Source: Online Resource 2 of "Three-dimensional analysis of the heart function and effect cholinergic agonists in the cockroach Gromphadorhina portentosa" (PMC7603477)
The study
The authors film the heart of the Madagascar hissing cockroach in semi-isolated preparations (adult-type body, males only; head, legs, ventral surface and viscera removed, kept in saline) while an isotonic transducer records dorsal-ventral movement. They test acetylcholine, nicotine and muscarine, applied as a 20 µl drop on the heart.

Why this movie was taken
It records an intracardiac valve in the third abdominal segment in the acetylcholine experiment. The dose is unsure: the figure made from this movie says 1 mM, the text says 5.5 mM. Whether the movie includes the period before the drop is not stated. It is a single view through a stereomicroscope, without fluorescent markers. According to that figure, the view is ventral, anterior left, posterior right. A transducer sensor rests on the preparation; the dark round object at left may be it, but this is unsure. The valve is not always in the focal plane. No clock or scale bar is visible in the first and last frames; frame interval is not stated.

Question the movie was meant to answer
How do the intracardiac valve and heart wall move in the presence of acetylcholine?

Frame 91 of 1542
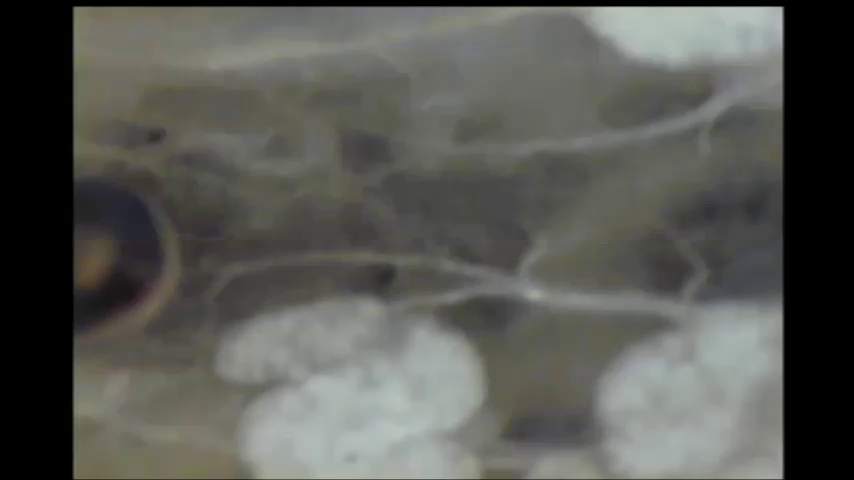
The cockroach heart is a thin-walled muscular tube along the dorsal midline that pumps hemolymph toward the head. From work on other insects, hemolymph enters through valved ostia and wave-like contraction of the wall propels it (PMC6121077). In Drosophila, intracardiac valves seal the lumen in diastole and open in systole (PMC11925464); the valve here probably does much the same. The muscle can generate its own rhythm, and in cockroaches cardiac neurons along the tube probably modulate it. Acetylcholine is expected to speed the heart, perhaps through nicotinic receptors on those neurons, so the experiment asks how the drug changes wall excursion and valve opening as well as rate. A title reading "Control" fills the screen until just before this frame, so the heart is seen here untreated.

The heart probably occupies the translucent band running anterior to posterior between two long, branching tubes. Those tubes look like tracheae, air-filled and therefore reflective, which deliver oxygen directly to the heart and its surroundings. The lobed, opaque masses flanking them are most likely fat body, the insect's storage and metabolic tissue, left behind when the viscera were removed. A pale band runs obliquely across the lumen from beside a small tracheal branch; it could be a valve leaflet, but one frame cannot separate that from a fold of wall. Nor can it distinguish systole from diastole or show whether the heart is beating.

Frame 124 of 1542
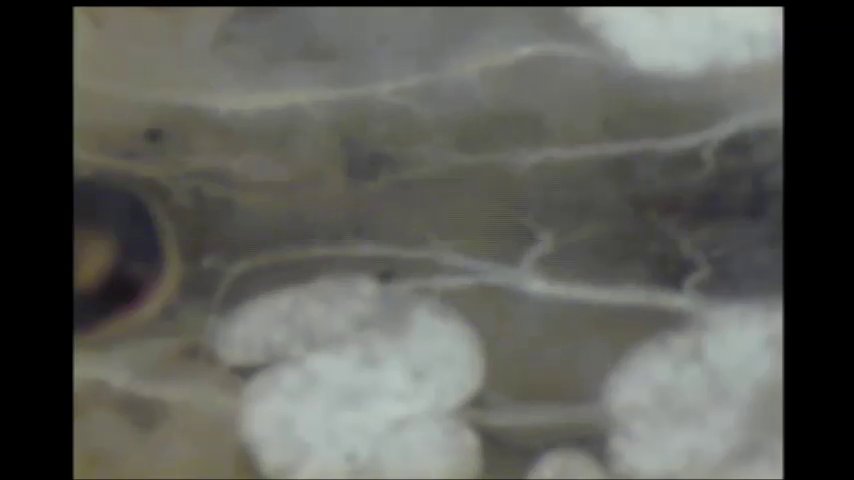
The heart is beating: its wall contracts and relaxes through what looks like at least one full cycle, with very similar states recurring about 22 frames apart. The tracheae flanking it are drawn toward the midline and then spread again, most clearly along one side, so they probably ride on the contracting wall or its attached tissue. By this reading frame 91 was near full relaxation, and the heart is now in a contracted phase, with its flanking tracheae closer together.

A pale, oblique band crosses between the tracheae in the relaxed state, fades as the heart narrows, returns near one side as it widens, then spans the gap again before disappearing. This is probably a valve leaflet, swung aside by forward flow in systole and returning across the lumen in diastole to limit backflow. A fold of heart wall passing through focus could look similar, and the flow itself is invisible. Since this stretch follows the "Control" title, the cycle is the heart's own untreated rhythm.

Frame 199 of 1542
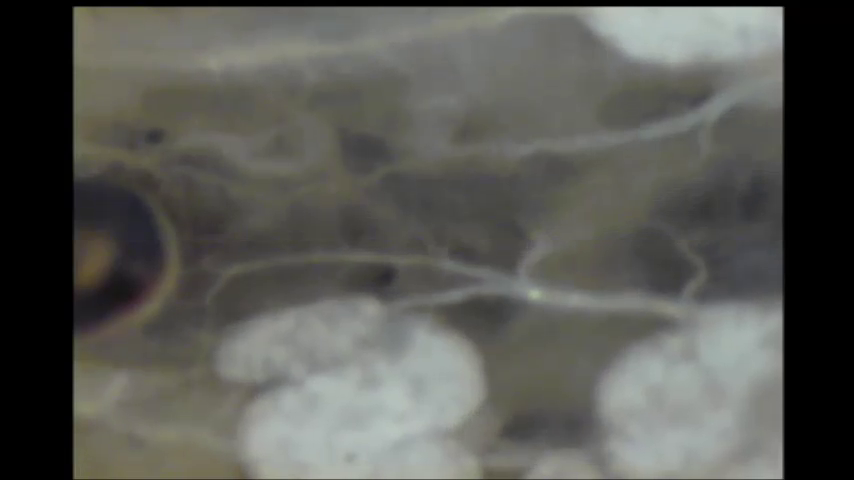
The heart keeps cycling, passing through further contractions and relaxations and ending this interval relaxed. The flanking tracheae have spread apart again, and the nearby fat body lobe has moved outward with them, so each beat tugs on the tissue around the heart as well as narrowing the tube.

The presumed valve leaflet lies obliquely across the lumen whenever the heart is most widely relaxed (frames 137 and 199), and is absent when it is narrowed (149 and 187). The phases in between are more informative. At frame 161 the tracheae are still fairly widely spread but the band has already gone. At 174 it is back, blurred by fast movement. If the beat still lasts about 21–22 frames, 161 falls at the onset of contraction, suggesting that rising pressure displaces the leaflet before the wall has narrowed much. Focus shift remains an alternative.

Successive relaxed states look alike, as expected of a steady control rhythm.

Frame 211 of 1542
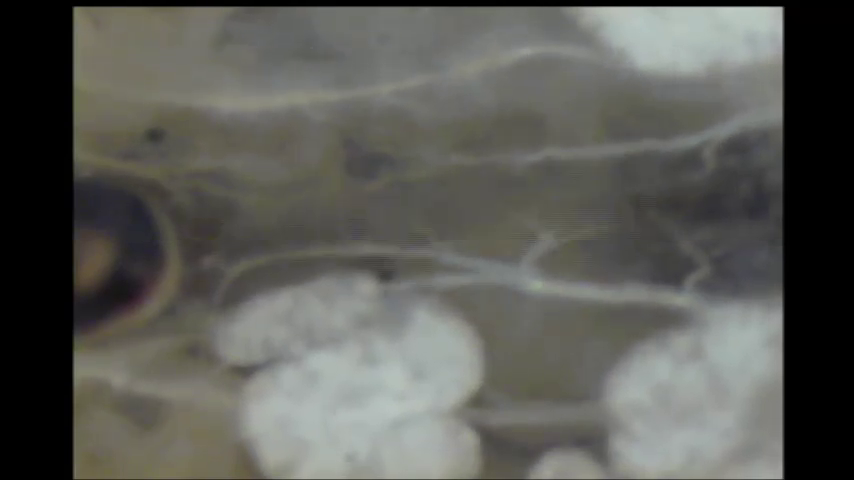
The heart goes from diastole into systole, and its valve moves before the wall does. At frame 199 the presumed leaflet lies obliquely between the tracheae. By 201 it is blurred by fast motion and shifted anteriorly, while the tracheae and fat body have barely moved. By 205 the band has gone and the tracheae are drawing together. Most of the narrowing is done by 207 and little is added by 211.

This strengthens the earlier reading that the leaflet opens at the onset of contraction. A forward sweep fits hemolymph pushing it toward the head better than a focus shift alone. Perhaps more posterior segments contract first and send the flow ahead of local narrowing, but that wall lies out of view and dorsal-ventral shortening would be hard to see.

At 211 a diffuse pale patch lies between the still-close tracheae, possibly the leaflet starting to return.

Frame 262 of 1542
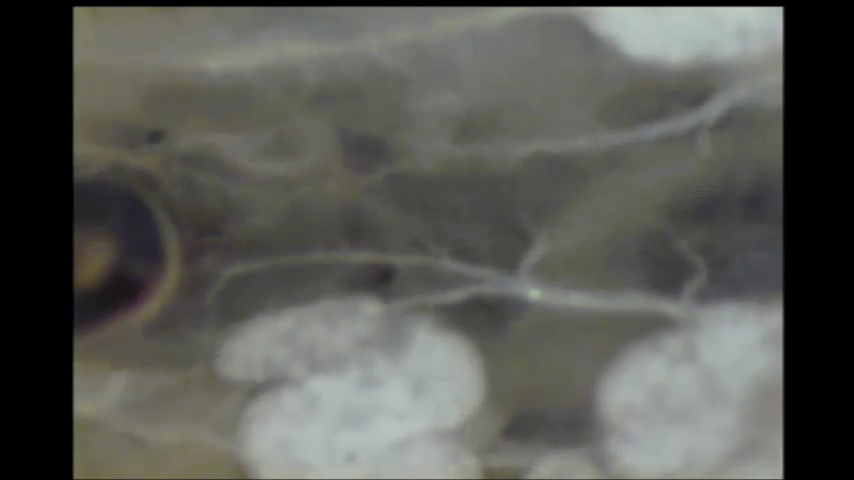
The heart completes further beats at about the same rhythm, contracting at 211, 228 and 253 and lying relaxed at 219, 245 and 262. At 253 the tracheae and fat body are drawn toward the midline, and by 262 they have spread again as the wall relaxes.

The new information is the direction of the presumed leaflet's movement. Its backward stroke is brief and falls at the end of systole: at 232, with the wall still narrow, a streaked patch lies by the small tracheal branch, and by 235 the leaflet is a sheet pointing posteriorly from that branch. Through the rest of refilling it moves forward. At 238 it still arches posteriorly, in full relaxation (262) it lies obliquely across, and at 245 it is already blurred and displaced anteriorly while the wall is wide. A brief reversal of flow as contraction ends could throw it backward, and inflow from the segment behind could then carry it forward. Flow is invisible, and wall tissue changing focus could contribute.

Beats come about 21 frames apart and are similar in size, so the untreated rhythm is steady.

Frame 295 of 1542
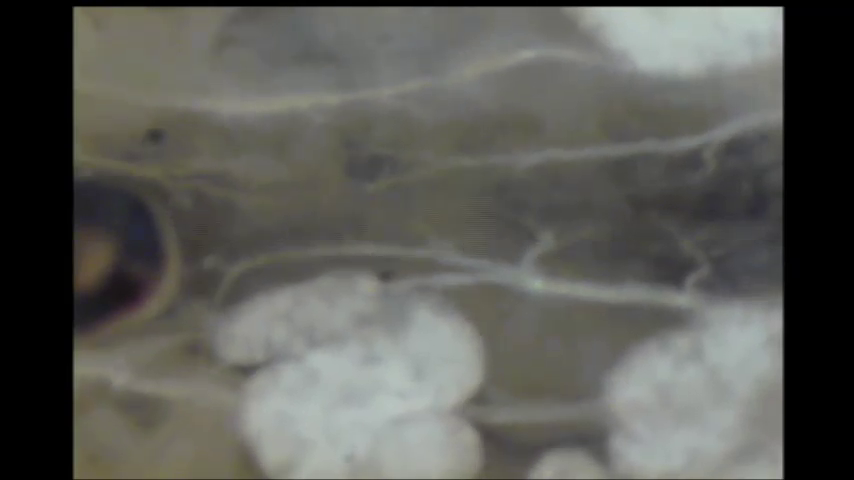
The heart runs through about one and a half more beats at its earlier rhythm: diastole at 262, systole at 273, wide relaxation at 284 and renewed contraction by 295. The tracheae and fat body move inward and outward by much the same amount each time.

The presumed leaflet again clears early, gone by 267 and 289 with the wall only partly narrowed. Its return also seems to start before refilling: at 273 a motion-blurred pale patch already lies between the still-close tracheae, and by 279 the wall is wide and the leaflet is a blurred sheet extending posteriorly. It spans the lumen obliquely at 284, slightly anterior to its place at 262. This supports the patch at 211 being a returning leaflet. Elastic recoil as forward flow wanes, or slight backflow, could start the return; refocusing wall tissue remains possible.

Beats are still 21–22 frames apart, so the control rhythm holds.

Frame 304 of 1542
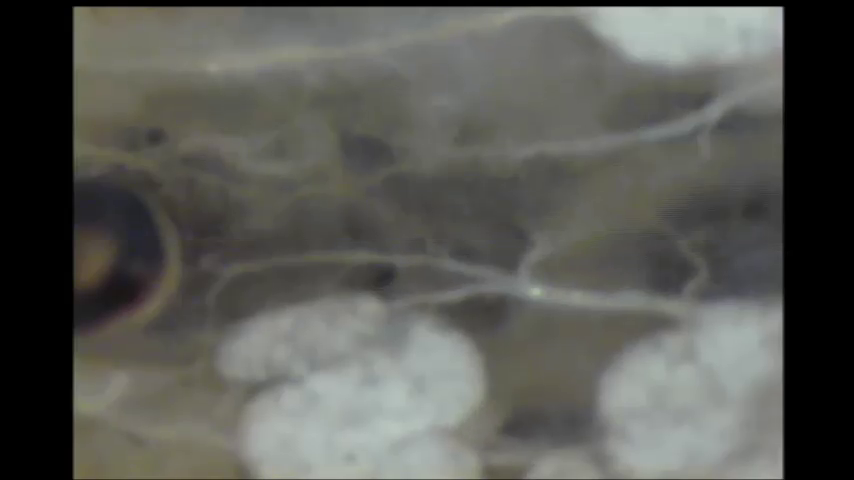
The heart goes from systole into diastole, and the presumed valve leaflet's return can now be followed through a single beat. At 297 the flanking tracheae are still close together, but a faint, motion-streaked patch has appeared beside the small tracheal branch. By 301 the wall has re-expanded, the fat body has moved outward, and the leaflet is a pale sheet pointing posteriorly from that branch. By 303–304 the tracheae have barely moved further, while the sheet has turned forward and slants more steeply toward the opposite wall.

The backward stroke therefore starts before visible refilling and is over by the time the wall is wide. What follows is a slower forward turn that brings the flap across the lumen. The near end stays by the branch, as a hinge would, which favours a swinging flap over wall tissue simply coming into focus. Brief backflow or elastic recoil at the end of contraction could drive the first movement, and hemolymph arriving from behind the second; flow itself remains invisible.

Timing and excursion match earlier control beats.

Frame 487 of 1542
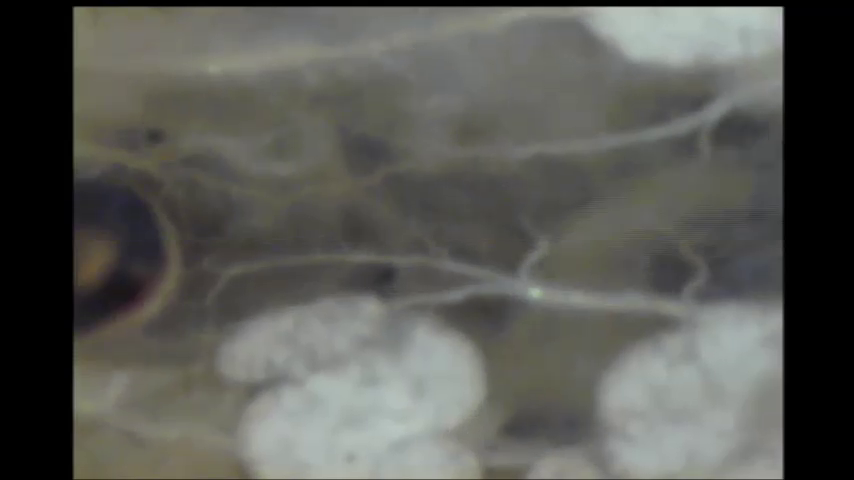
The heart keeps pumping with the same wall–valve coupling. The wall is contracted at 335, 395 and 457, with the tracheae and fat body pulled inward and the presumed leaflet gone from the lumen. It is relaxed at 365, 426 and 487, with the flap again slanting back from the small tracheal branch. At 487 the flap's free part is still blurred and lies further posterior than at 304, so it is at an earlier point of its forward turn, although the wall is already wide. Refilling of the local chamber thus runs ahead of the flap's crossing of the lumen.

The heart completes about nine beats here, averaging 20–21 frames, barely shorter than before. Around 348–376 it gives one quicker beat of about 18 frames and two shallower contractions (358 and 376), then returns to beats of about 21 frames with full excursion. A shorter filling time before a beat could reduce how far the wall moves, but three-frame sampling may also miss the deepest point. No drug is present yet, so this is the heart's own beat-to-beat variation.

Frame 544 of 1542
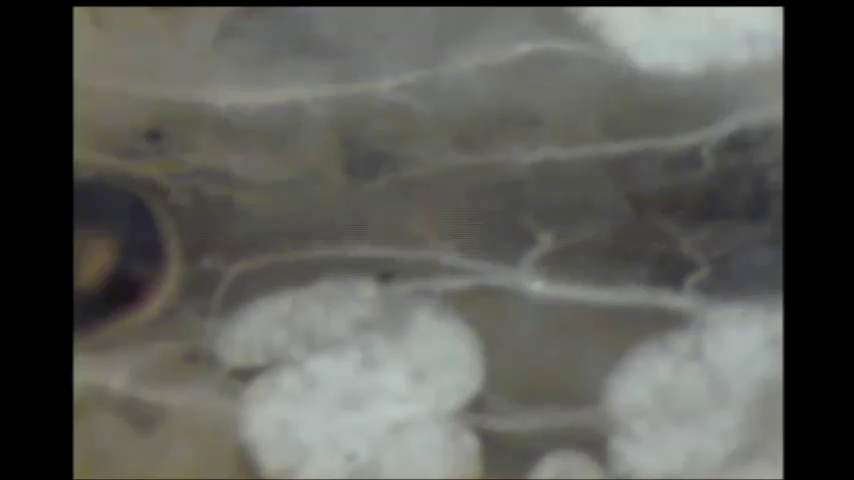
The heart keeps its control rhythm, with wall and valve in the same sequence. Matching phases recur after about 21 frames: the presumed leaflet lies back against the side of the small tracheal branch at 505 and again at 526, and sweeps anteriorly, blurred, at 514 and again at 535. The slightly quicker beats seen earlier have not lasted.

The flap moves ahead of the wall in both directions. It points posteriorly while the chamber is only partly re-expanded (505, 526), and is already driven forward while the wall is widest (514, 535). At 497 it has gone, with the tracheae still fairly far apart. In between, at 508–511 and 529–532, it turns steadily forward as the chamber fills, so the only backward movement is the quick stroke hidden between 502 and 505, and again between 523 and 526. By 544 the heart is in systole, the tracheae and fat body drawn inward and the lumen clear of the flap.

Wall excursion shows no clear change from earlier control beats.

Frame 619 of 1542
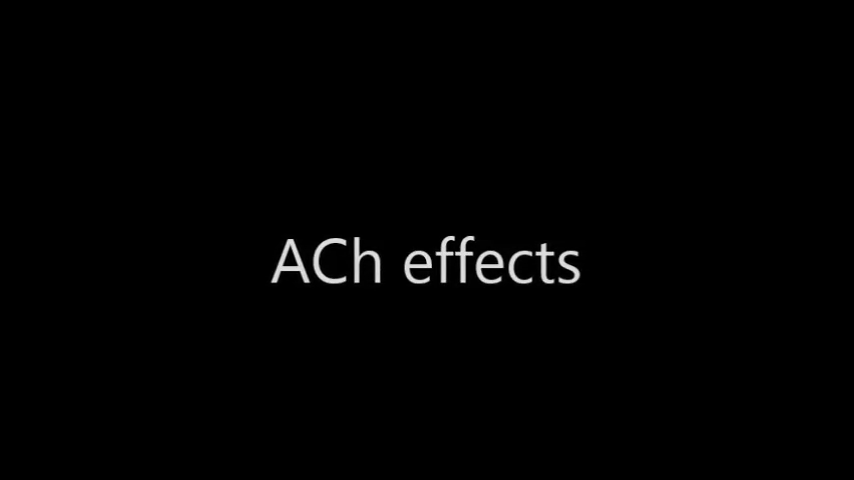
The heart is out of view in this interval, so nothing can be said about its wall or valve. A title reading "ACh effects" replaces the preparation just after frame 544 and is still there at 619. With the "Control" title at the start, it marks everything up to 544 as the untreated baseline.

That baseline is a beat of about 21 frames with only small beat-to-beat variation. The chamber spends slightly more than half of each beat wide, and its width at the flanking tracheae falls by about one eighth in systole. The presumed leaflet clears before most wall narrowing, flicks backward at the end of systole and turns forward across the lumen as the chamber fills. If acetylcholine drives the cardiac neurons, I would expect faster beats, perhaps with less time for refilling and for the flap's swing. The cut hides how long after the drop filming resumes, so the onset of the response may be missed.

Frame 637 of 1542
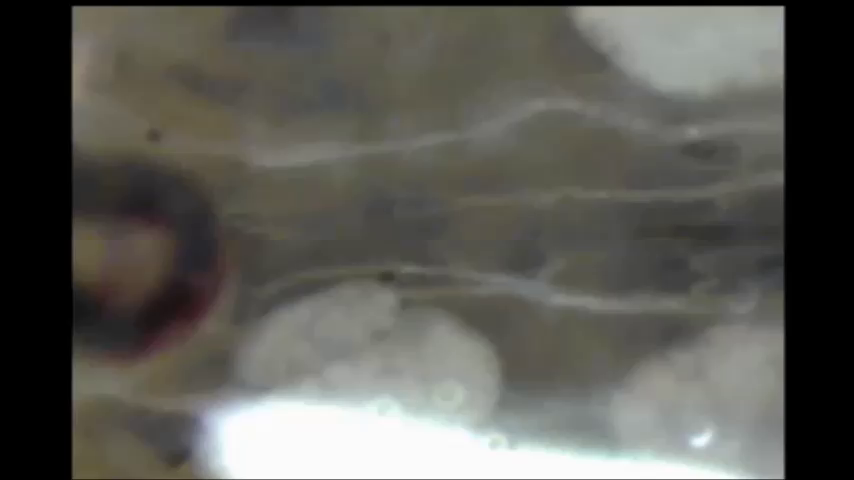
The heart is back in view, presumably now exposed to acetylcholine, and it is strikingly narrow. The tracheae flanking it lie about a quarter closer together than at any normal systole of the control, mainly because the far-side trachea has moved toward the midline. Fat body lobes and tracheal branches keep about their control size, so magnification does not explain it, and the far-side fat body has moved in much less than the trachea. Lasting contraction of the heart wall or of the tissue attached to it is one likely cause. Displacement by the drop, or by the sensor, which also looks shifted, is another.

No oblique leaflet spans the lumen beside the small tracheal branch. In the control that was the state in systole, so the heart is probably in that part of its cycle, though a flap no longer closing fully or a shift in focus would look the same.

One frame cannot show whether the heart is beating. If it is, matching phases recurring in clearly less than 21 frames would point to acceleration, provided both sections play at the same speed.

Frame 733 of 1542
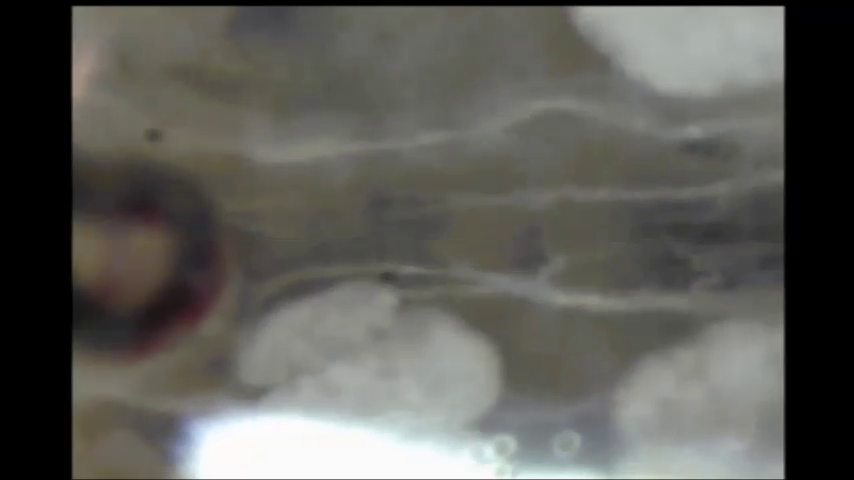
The heart is beating fast, with about six regular beats of 15–16 frames each. That is roughly a third quicker than the control if playback speed is the same. Acetylcholine is probably exciting cardiac neurons that drive the muscle, although no neuron is visible. Round bodies, probably bubbles or droplets from the added drop, drift posteriorly.

The beat has also changed shape. The wall stays narrow for about as long as in the control, 9 or 10 frames (for example 712–718 and 727–733), but is wide for only about 6 frames instead of 12. Diastole therefore absorbs the shortening. The heart also stays narrower throughout: the flanking tracheae at their widest are still closer together than in control systole, while they move only slightly less with each beat. Raised muscle tone could do this; lasting displacement by the drop or sensor remains possible.

The valve keeps working. The presumed leaflet streaks backward with the wall still narrow (703), slopes posteriorly or stands across beside the branch as the wall widens (706), lies further forward at 709, and has cleared by 712.

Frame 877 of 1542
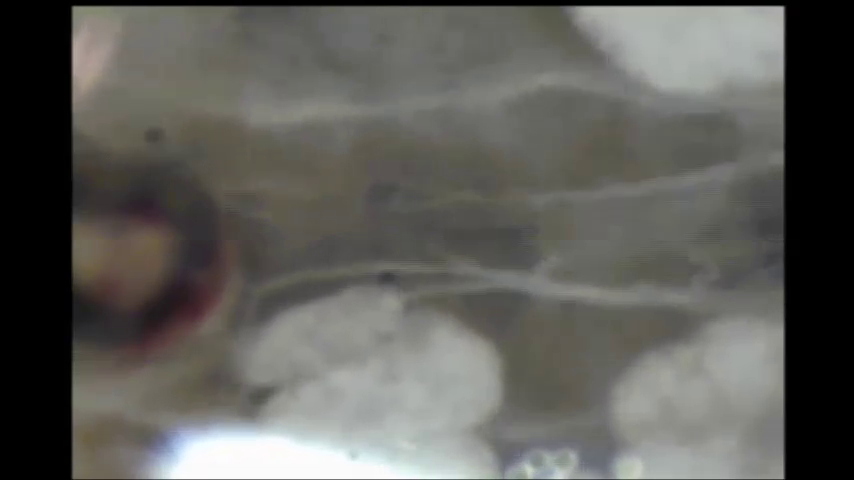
The heart keeps beating fast and without a pause, about nine times at 15–16 frames per beat, and its valve cycles with every beat. One beat shows the sequence. At 841 the wall is narrow and the presumed leaflet has cleared forward. At 844, with the tracheae still close, it is streaked by fast backward motion. At 847 the wall has sprung open and the leaflet is a broad sheet sloping posteriorly from the small tracheal branch. At 850 it stands more squarely across, and by 853 it is swept in front of the branch as the wall starts to narrow. The same states return at 877–886.

The order is that of the control: a quick backward stroke at the end of systole, then a forward turn through refilling. Acetylcholine has compressed it. The open, filling part of the beat lasts about 6 frames, half its control length, while the narrow part is hardly shorter. Probably the drug raises the rate through cardiac neurons, leaving the contraction itself about as long. The tracheae still do not spread to their control systolic spacing, so the heart remains narrowed.

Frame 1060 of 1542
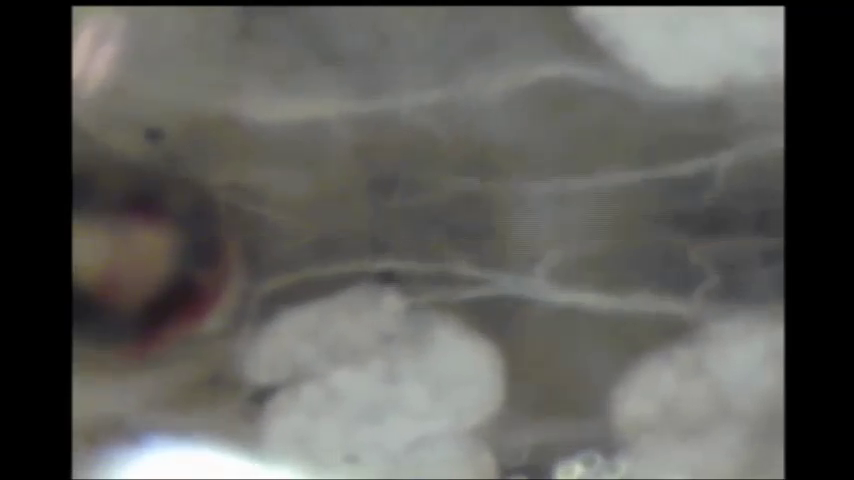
The heart beats every 15 frames or so, against 21 in the control, and the wall and valve keep their sequence. About twelve beats pass here, marginally faster than just after filming resumed. At the moments near 877–938 the presumed leaflet extends posteriorly from the small tracheal branch; at 1029 it is shorter and further forward, and at 1060 it spans the gap as a motion-streaked band. These are matching moments from successive beats, each slightly later in the cycle, not slow motion of the flap.

The flap thus turns forward during refilling and is driven further forward while the wall is widest, even though diastole now lasts only about 6 frames. Acetylcholine is probably exciting the cardiac neurons, raising the rate by about 40% if playback speed is unchanged.

The wall excursion, about 18–20% smaller in absolute terms than the control, is a similar share of the now smaller width. The heart is also slowly widening between systoles as well as in diastole, which suggests that the early narrowing is beginning to relax, or that displaced tissue is settling back.

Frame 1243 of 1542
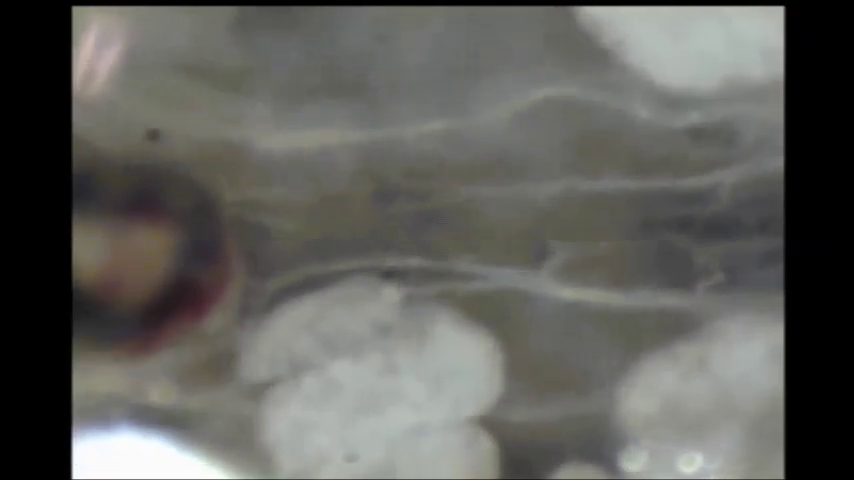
The heart goes on beating fast and regularly, now just under 15 frames per beat, about twelve beats in all. Sampled moments step slowly through the cycle because each falls slightly later in its own beat. From 1060 to 1151 the presumed leaflet spans the gap between the wide-set tracheae, motion-streaked and slightly further anterior by the end. By 1182 it has left that place and the far-side trachea has begun to move inward. By 1243 that trachea and the fat body are drawn further toward the midline as the wall narrows.

The flap no longer disappears as it did in control systole. At 1183–1186 and 1195–1198 it remains visible as a pale patch just in front of the small tracheal branch while the wall narrows, then flicks back as a posterior sheet at 1189. Its forward travel seems shortened. A narrower lumen, less ejected hemolymph or simply less time could restrict it, and the changed focus could keep it in view.

Sustained cholinergic drive through the cardiac neurons would explain the steady fast rhythm. The chamber is wide for only about 5 frames per beat, though it now reaches a slightly greater width than soon after filming resumed.

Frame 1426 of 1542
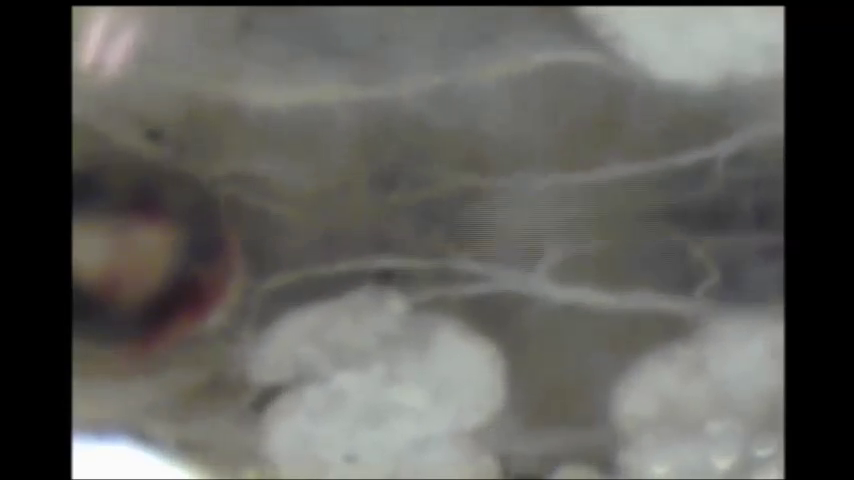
The heart runs through about twelve more beats under acetylcholine, now averaging 14–15 frames, so it is still quickening slightly. The sampled moments pass from systole (1243–1304) into re-expansion (1335–1395) and then to a wide chamber with the presumed leaflet driven forward and streaked (1426), each taken from a different beat.

Followed within a beat, the leaflet is a posterior sheet as the wall opens (1351), sweeps forward at full width (1354) and rests just in front of the small tracheal branch while the wall is narrow (1357–1360), still in view as in the beats just before. By 1363–1366 it has moved back beside the branch and the wall is opening again. The valve therefore makes its stroke in every fast beat.

The chamber does not regain its control width. At its widest the flanking tracheae are still roughly a fifth to a quarter closer than in control diastole, though further apart than when filming resumed, and the wide phase lasts about 5 frames instead of 12. Less filling per beat is likely, but volume, leaflet sealing and flow cannot be seen. Sustained excitation of cardiac neurons remains the likely cause of the rate.

